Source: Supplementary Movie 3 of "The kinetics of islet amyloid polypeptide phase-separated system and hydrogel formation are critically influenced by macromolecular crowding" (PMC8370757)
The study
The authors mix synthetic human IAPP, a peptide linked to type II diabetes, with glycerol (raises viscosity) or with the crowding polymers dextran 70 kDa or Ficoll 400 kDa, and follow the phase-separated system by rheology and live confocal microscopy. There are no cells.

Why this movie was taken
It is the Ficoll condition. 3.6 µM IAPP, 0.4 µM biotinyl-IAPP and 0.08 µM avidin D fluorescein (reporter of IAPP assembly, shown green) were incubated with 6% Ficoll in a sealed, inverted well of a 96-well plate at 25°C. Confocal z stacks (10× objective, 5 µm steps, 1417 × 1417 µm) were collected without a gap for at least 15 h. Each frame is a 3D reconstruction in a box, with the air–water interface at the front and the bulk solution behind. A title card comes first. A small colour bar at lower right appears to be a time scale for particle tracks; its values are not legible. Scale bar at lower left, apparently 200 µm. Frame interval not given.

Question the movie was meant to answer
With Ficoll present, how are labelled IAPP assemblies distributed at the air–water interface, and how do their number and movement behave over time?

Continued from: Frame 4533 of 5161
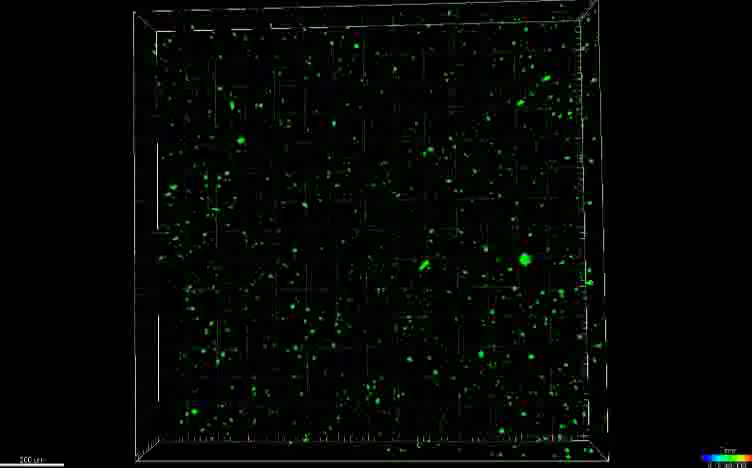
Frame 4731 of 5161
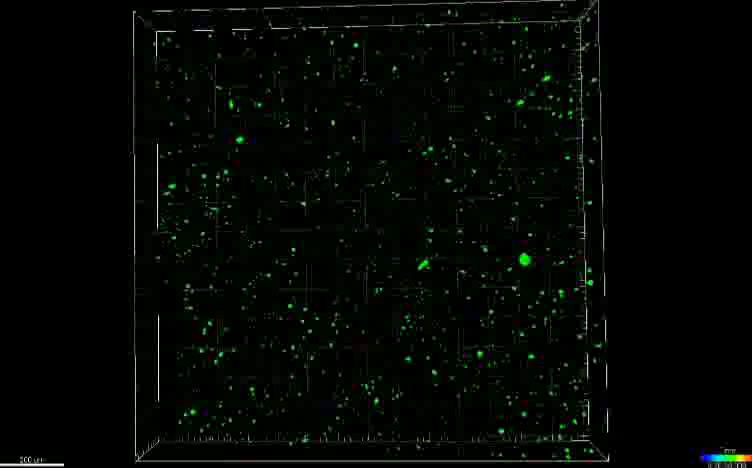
IAPP assemblies stay in slow, uneven drift without coarsening. The largest assembly shows almost no movement. The rod and the bright body high on the formerly sparse side move about 4 µm, assemblies midway down that side about 6 µm, and those low on it and in the lower middle about 5–8 µm, all toward the same edge. The lower middle still leads slightly, which fits a local flow dragging an interfacial peptide film.

The compact body near the lower corner and its small neighbour remain side by side with steady signal; the corner body only seems to dim at the end, at a video refresh. Settled bodies as a group also keep their signal, so no recruitment or loss of peptide is shown. The rod stays elongated, and no fusion is evident.

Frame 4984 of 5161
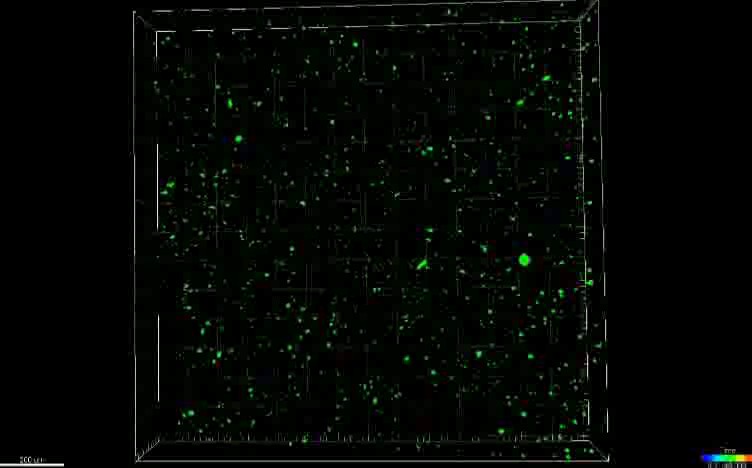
IAPP assemblies end this stretch still drifting slowly as a shared population, without coarsening. The largest moves barely 1 µm, the rod a few micrometres, the bright body high on the formerly sparse side about 5 µm, those midway down it about 6 µm, and several in the lower middle up to 8–9 µm, all toward the same edge. The lower middle still leads, so the uneven pattern persists although the pace has fallen to less than half of its value during the earlier widespread drift. A weakening stream, or an interfacial peptide film that resists it more, would fit.

The rod keeps its length and, within measurement error, its width, and has turned a little further toward the direction of drift. A small body lies against it without fusing. A rod that survives this long without shortening or rounding is hard to reconcile with a freely flowing droplet and suits a gel-like or fibrillar aggregate. Settled bodies keep their signal on average, and their number is steady.

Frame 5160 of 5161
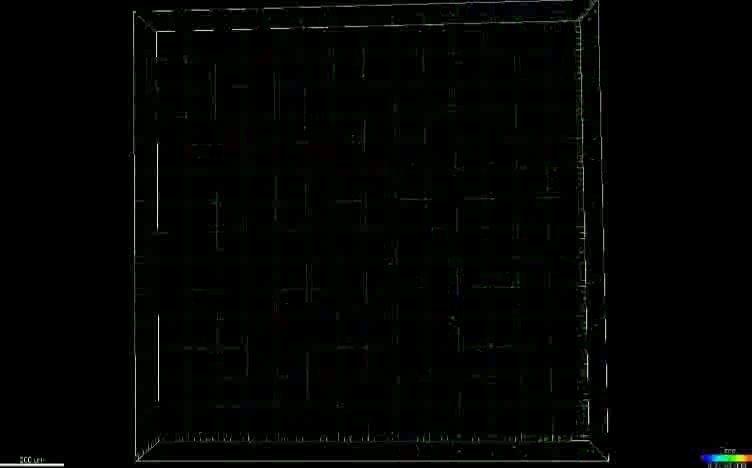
IAPP assemblies persist to the last populated view as many separate, slowly drifting bodies. The largest barely moves, the rod about 3 µm and assemblies on the formerly sparse side mostly 2–5 µm in this short interval, much the same pace per frame as just before, so the layer has slowed but not stopped. The rod stays elongated, and no fusion is evident.

Every assembly then vanishes together in the closing frames, while the box outline remains. Dissolution, detachment or sinking would hardly remove large and small bodies across the whole field at once, so this is almost certainly an empty final time point in the reconstruction and says nothing about the peptide.

Overall, with Ficoll present, IAPP assemblies accumulated at the interface, many gliding in preformed and stopping, until their number levelled off a little past the middle of the movie. They then stayed separate and drifted slowly and unevenly with little enlargement. Ficoll's viscosity, an interfacial peptide film or gel-like assemblies could each limit coarsening. This movie alone cannot separate them, nor show Ficoll's specific effect without a no-crowder control and the other conditions.

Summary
Human IAPP, an amphipathic peptide, is known from other work to adsorb and gel at air–water interfaces [PMC4989184]. Ficoll should favour association by excluded volume but slow diffusion through viscosity.

After the title card (frame 12), labelled assemblies appear as scattered spots, few at first. Many arrive preformed: they glide tens of micrometres in one direction and then stop. A body about 40 by 33 µm appears abruptly by frame 226, and a rod about 44 µm long slides in over about 110 µm and stops by 451. Detectable bodies roughly triple between 298 and 1178, rise by more than half again from 1376 to 2751, then level off as gliding arrivals become rare.

The settled layer drifts the same way as the arrivals, but tens of times more slowly. Between 1376 and 4126 the rod moves about 70 µm, assemblies low on the formerly sparse side about 90 µm, the fastest about 150 µm and the largest about 25 µm. The pattern is steady and the pace falls gradually, to less than half by 4984. Bodies keep their signal on average, and none clearly fuses or enlarges. The disappearance by 5160 is almost certainly an empty time point.

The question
Largely answered in appearance. With Ficoll, labelled IAPP forms many separate, scattered assemblies, about twice as many on one side at first (298) and nearly even by 1684. Their number rises until about 2751 and then holds. Once settled they move slowly, collectively and unevenly, mostly toward one edge, and large bodies neither coarsen nor obviously merge.

The paper's glycerol movie shows roughly twice as many detectable bodies late on, and its count is still rising; its dextran movie shows about half as many. In both, settled bodies move less than 10 µm over about a quarter of the movie, against about 60 µm on the fast side here over a similar stretch. With one well each and differing views, this does not establish an effect of Ficoll.

The face-on view cannot confirm that each assembly lies at the interface. Changes between pale and labelled appearance cluster at video refreshes without a matching change in total light, so they do not report peptide exchange. Without readable times, speeds cannot be given.

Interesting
1. Assemblies seem to dock from a moving bulk and then be held. Neighbours followed from 1376 to 4126 changed their spacing by a median of only 3 µm, whereas by my rough estimate free 5 µm particles in 6% Ficoll would wander tens of micrometres over hours. A peptide film may hold them beyond viscous slowing. Fairly sure of the docking, moderately of the film. Track depth and speed through arrival, with inert beads in Ficoll without IAPP as control.

2. The rod turns by about 25° from 1376 to the end, in the sense expected because assemblies below it travel farther than those above. The layer also spreads in two directions. This suggests that a bulk stream shears and stretches the film. Moderately sure, since tilt in depth looks similar. Map the displacement field in 3D, and vary sealing to test for evaporation-driven flow.

3. The largest body becomes slightly rounder (length to width about 1.15 at 2751, 1.09 at 4126), whereas the rod never rounds up. Droplets and gel-like or fibrillar bodies might coexist. Low confidence. Photobleaching recovery and thioflavin T on both would test this, with a non-avidin label to exclude crosslinking.

